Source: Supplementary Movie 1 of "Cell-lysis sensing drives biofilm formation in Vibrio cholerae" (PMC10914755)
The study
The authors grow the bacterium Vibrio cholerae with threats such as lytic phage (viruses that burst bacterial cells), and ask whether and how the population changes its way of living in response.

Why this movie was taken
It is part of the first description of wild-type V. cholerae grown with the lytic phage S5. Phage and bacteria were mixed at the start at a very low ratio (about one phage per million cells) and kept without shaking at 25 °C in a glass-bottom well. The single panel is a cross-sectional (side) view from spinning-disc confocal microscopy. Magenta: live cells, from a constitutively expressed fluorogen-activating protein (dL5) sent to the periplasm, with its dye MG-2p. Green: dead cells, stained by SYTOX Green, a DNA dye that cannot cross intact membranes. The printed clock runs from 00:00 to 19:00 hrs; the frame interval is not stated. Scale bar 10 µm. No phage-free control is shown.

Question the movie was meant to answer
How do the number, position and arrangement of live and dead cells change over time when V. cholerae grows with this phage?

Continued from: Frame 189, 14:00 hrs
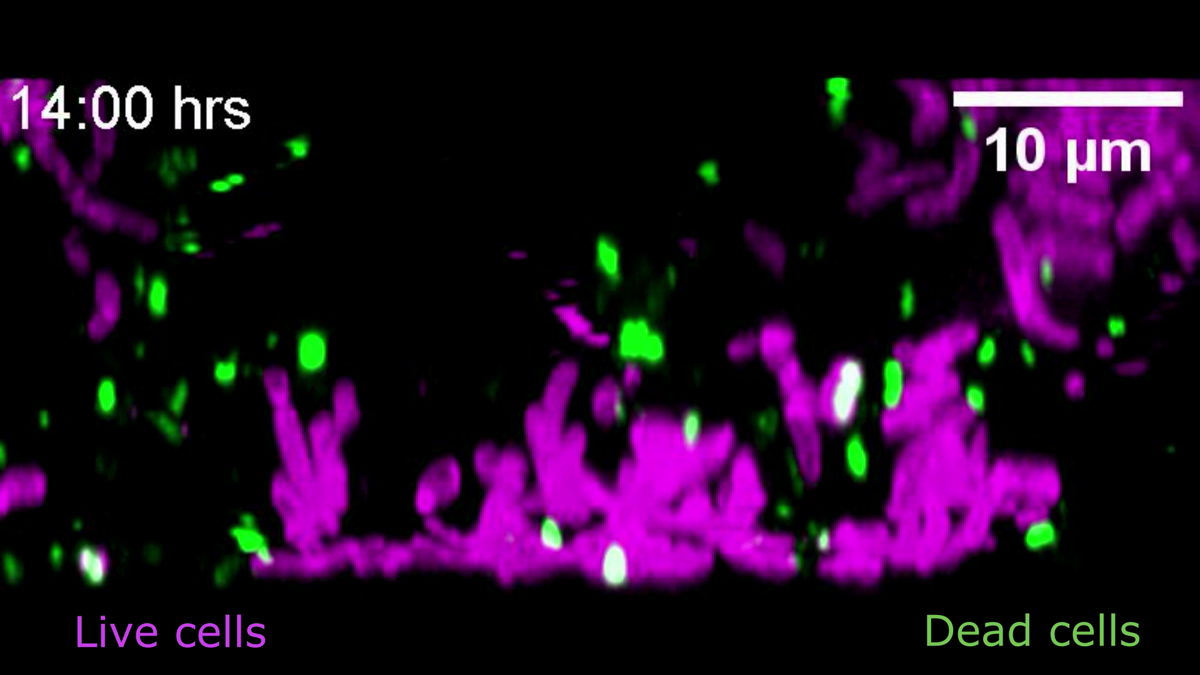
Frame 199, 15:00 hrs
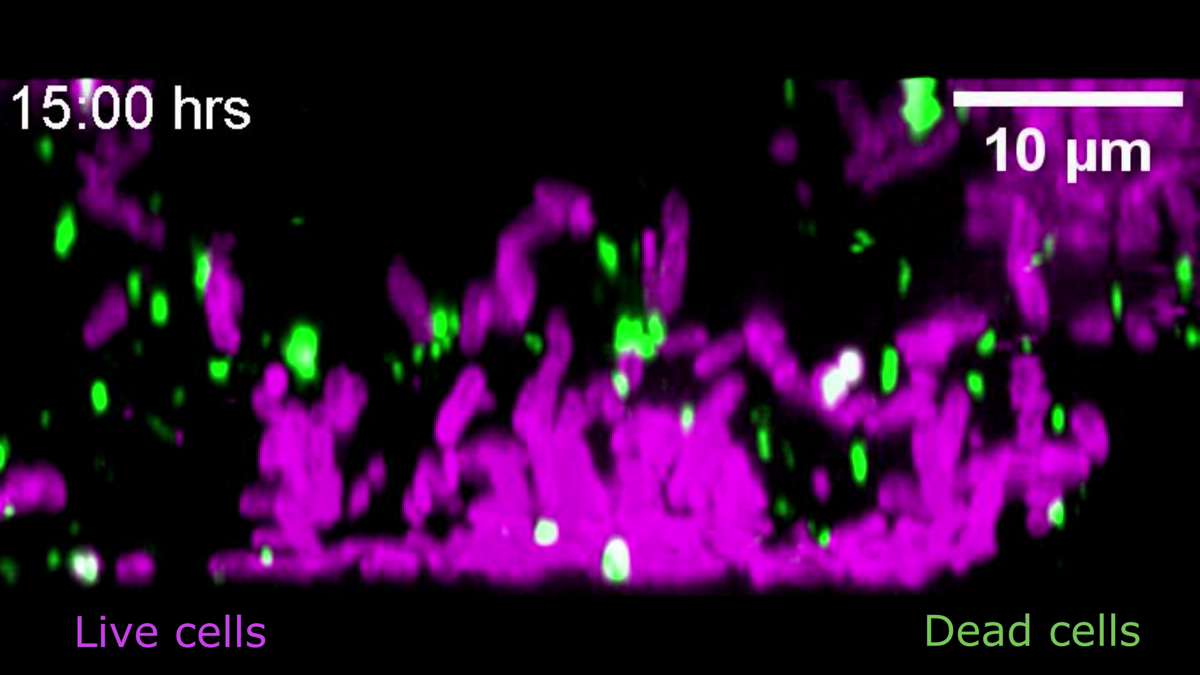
The *V. cholerae* community is filling in and thickening as surviving cells multiply, with the live area in the slice up by nearly half in an hour. The basal band now spans about 34 µm, gaps between columns close, and the central column rises from about 10 to 12 µm. Its upward-pointing cells fit daughters crowding one another while staying attached.

Many SYTOX-positive bodies hold their places within the mass and several micrometres above it, including the large dead clump over the centre, so they are not simply drifting debris. The large live group high above the surface also stays and becomes denser. Unlabelled matrix, released DNA or thin cell connections probably form a network reaching beyond the visible columns. Live cells now border the dead clump, and a bent live group about 6 µm tall appears nearby. Its sudden arrival favours drift or capture over growth in place.

Death remains patchy: a weakly SYTOX-marked site beneath the clump brightens, and new specks appear beside suspended groups, but neither proves new phage lysis. Continued growth beside corpses fits shielding or resistance, which these labels still cannot separate.

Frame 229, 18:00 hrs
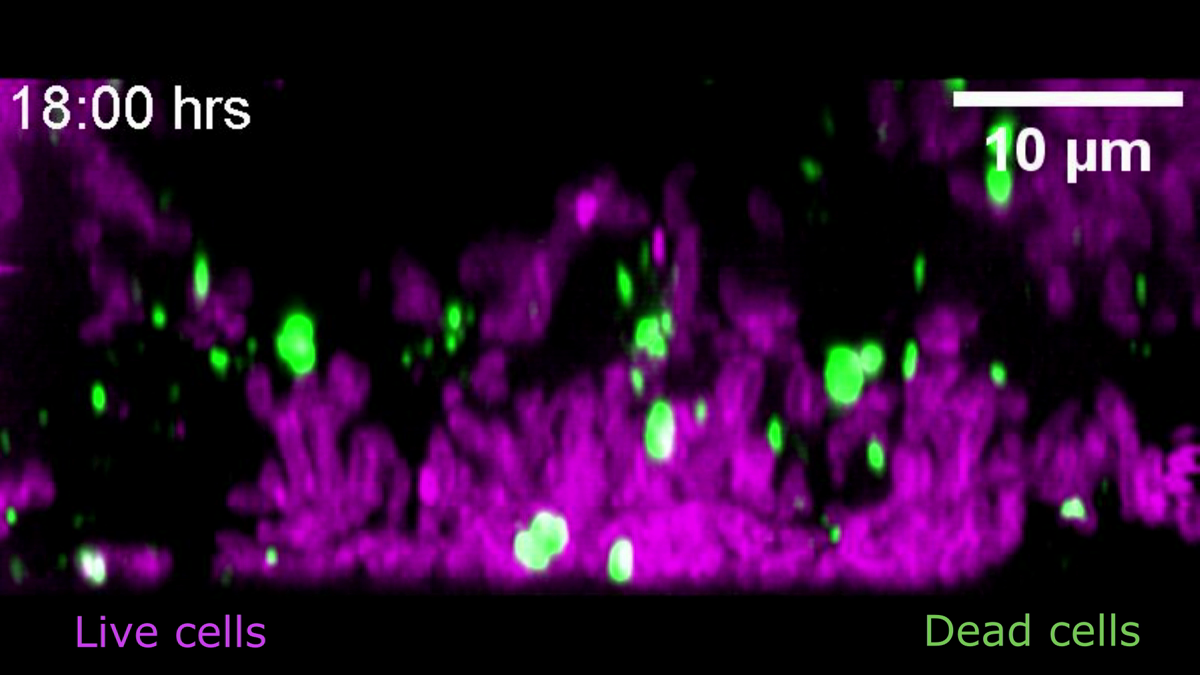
The *V. cholerae* community finishes filling in by 16:00 and then stops expanding, while phage-era corpses stay embedded within it. From 15:00 to 16:00 upright cells pack the gaps between columns, the central column reaches about 14 µm and meets the bent group above, and separate basal cells nearly join the main band. Afterwards occupied space within the mass levels off and its outer base stays put. Only a side branch continues to extend, to about 8 µm by 18:00, and its broken-outlined tip suggests loosely held cells. The bent group stays in place for three hours, so a persistent, unlabelled network probably holds it.

Death continues locally: a SYTOX body appears in the central column by 17:00, and a basal one more than doubles in width to about 2.4 µm. In the suspended pair, one cell loses most of its dL5 by 17:00 as its SYTOX body swells about threefold in area; its twin loses dL5 by 18:00 without such swelling. Late failure of the outer envelope could release dL5 and let DNA spread. Phage is not the only possible cause.

Live dL5 dims broadly, perhaps from dye depletion, bleaching or less protein per cell, so dimming does not show cell loss. Live neighbours beside these deaths still fit resistance or shielding.

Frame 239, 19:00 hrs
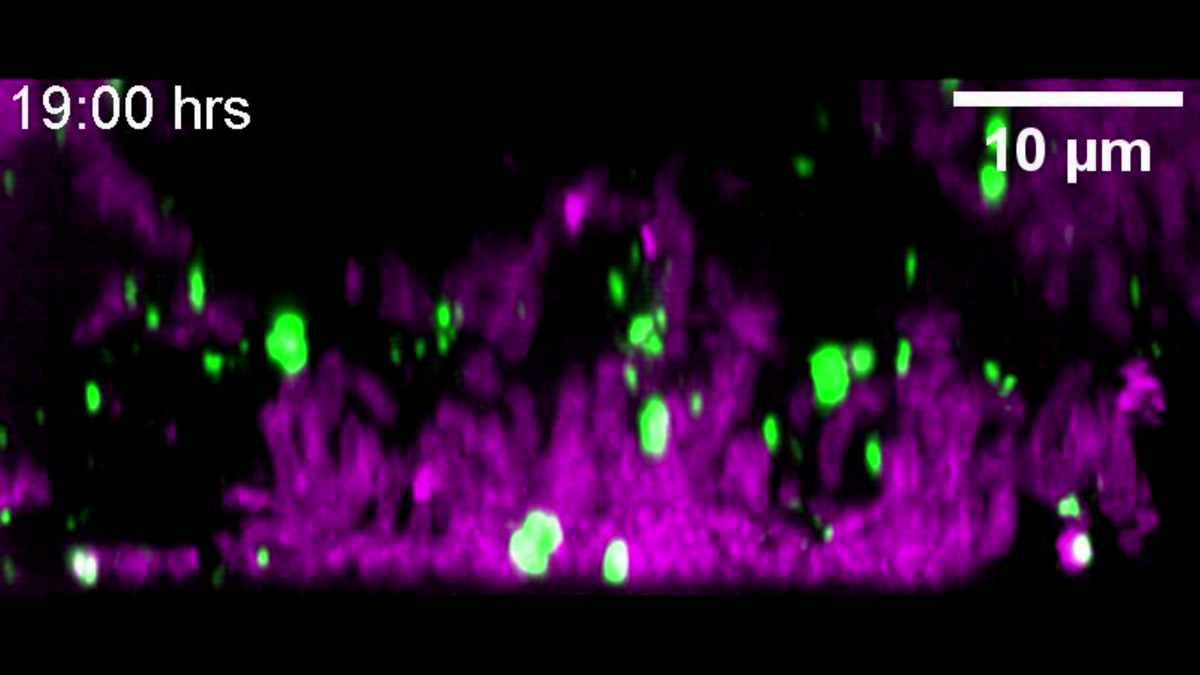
The *V. cholerae* community ends the movie as a stable, three-dimensional biofilm-like mass, with no measurable net growth in the last hour. The main body stays about 10 µm tall and the embedded corpses hold their places, apart from a 0.3 µm shift shared by the whole scene.

Its side branch is looser. The bright cells at the branch's far tip are gone from that spot, and a similar stepped cluster now sits at its upper edge, probably moving during the scan. Drift or capture therefore probably shapes this branch as well as division.

Beneath it, a body about 2 µm tall appears at the glass, its dL5 partly surrounding a SYTOX core. No live cell was there at 18:00, so it probably arrived dying or died after arriving. One SYTOX speck on the main mass becomes two, by fragmentation or another death.

Live cells thus persist beside local death. Phage probably drove this change from flat layer to clustered growth, but without a phage-free control or matrix label in this movie, cause and protection remain unproven.

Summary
*Vibrio cholerae* colonises glass, dividing and probably recruiting swimmers, while a lytic phage can amplify unseen inside intact cells until they burst. Here, about five founder objects (00:00) become a crowded, nearly continuous layer with swimmers above (03:00). By 04:00 that layer is gone: live area falls by about four fifths and SYTOX-positive bodies fill the slice, as expected if phage had finally outnumbered their hosts. Few live cells persist from 05:00 to 07:00, and some visibly die: a basal rod gives way to a double-labelled round body, then a dL5-free SYTOX remnant. From 08:00 to 11:00, survivors regrow as joined chains and bundles, some apparently growing while held above the glass. Growth stalls at 12:00 as deaths and losses offset it. Groups merge by 14:00 into a band with columns about 7–11 µm tall, fill in around lasting corpses until 16:00, then show little net growth to 19:00. Death continues in patches beside live cells, so the survivors are probably resistant or shielded, perhaps by matrix, but neither is shown.

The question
The movie partly answers the question. It clearly describes number, position and arrangement: live cells increase as a flat layer plus swimmers (01:00–03:00), collapse as dead bodies spread through surface and liquid (04:00), stay scarce (05:00–07:00), then return as attached multicellular groups (09:00–12:00) that become a three-dimensional, biofilm-like mass with dead cells within and above it (14:00–19:00). Alone, it does not show that phage caused this: it has no phage-free control, and phage, matrix and resistance are unlabelled. The study's bright-field movies supply part of the missing comparison: wild type without phage stays free of visible clusters, while wild type with S5 forms lasting clusters from about 08:00. One slice sampled hourly also cannot fully separate growth from drift and capture.

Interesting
1. Corpses hold their places for hours, some several micrometres above the visible columns. An unlabelled network of matrix or released DNA probably retains them. I am fairly confident of tethering, but not of its material. In a bright-field movie, phage-exposed ΔvpsL cells, which should lack VPS, form clumps that mostly disappear, so VPS probably helps clusters last. Matrix stains and DNase would test what holds the corpses.

2. SYTOX-positive cells lose dL5 at very different speeds: one basal body within an hour or so, a later pair only after about five hours, one cell swelling as it does so. The inner membrane may fail well before the outer envelope, giving a slower death than the dispersing lysis at 04:00. Confidence is moderate, because overlap with live neighbours can mimic double labelling. Labelled phage, an outer-membrane marker and faster imaging would help.

3. Regrowth keeps cells joined, unlike the flat first layer. This could be a response to lysed kin, or selection of resistant mutants whose altered surface makes them stick together. A response is now more likely: in a bright-field movie, lysate makes wild type form earlier, larger and longer-lasting clusters than untreated cells. With another phage, lysate was also enough, and cells from the resulting biofilms remained phage-sensitive (PMC11726461). Rechallenging and sequencing these S5 survivors would test resistance here.

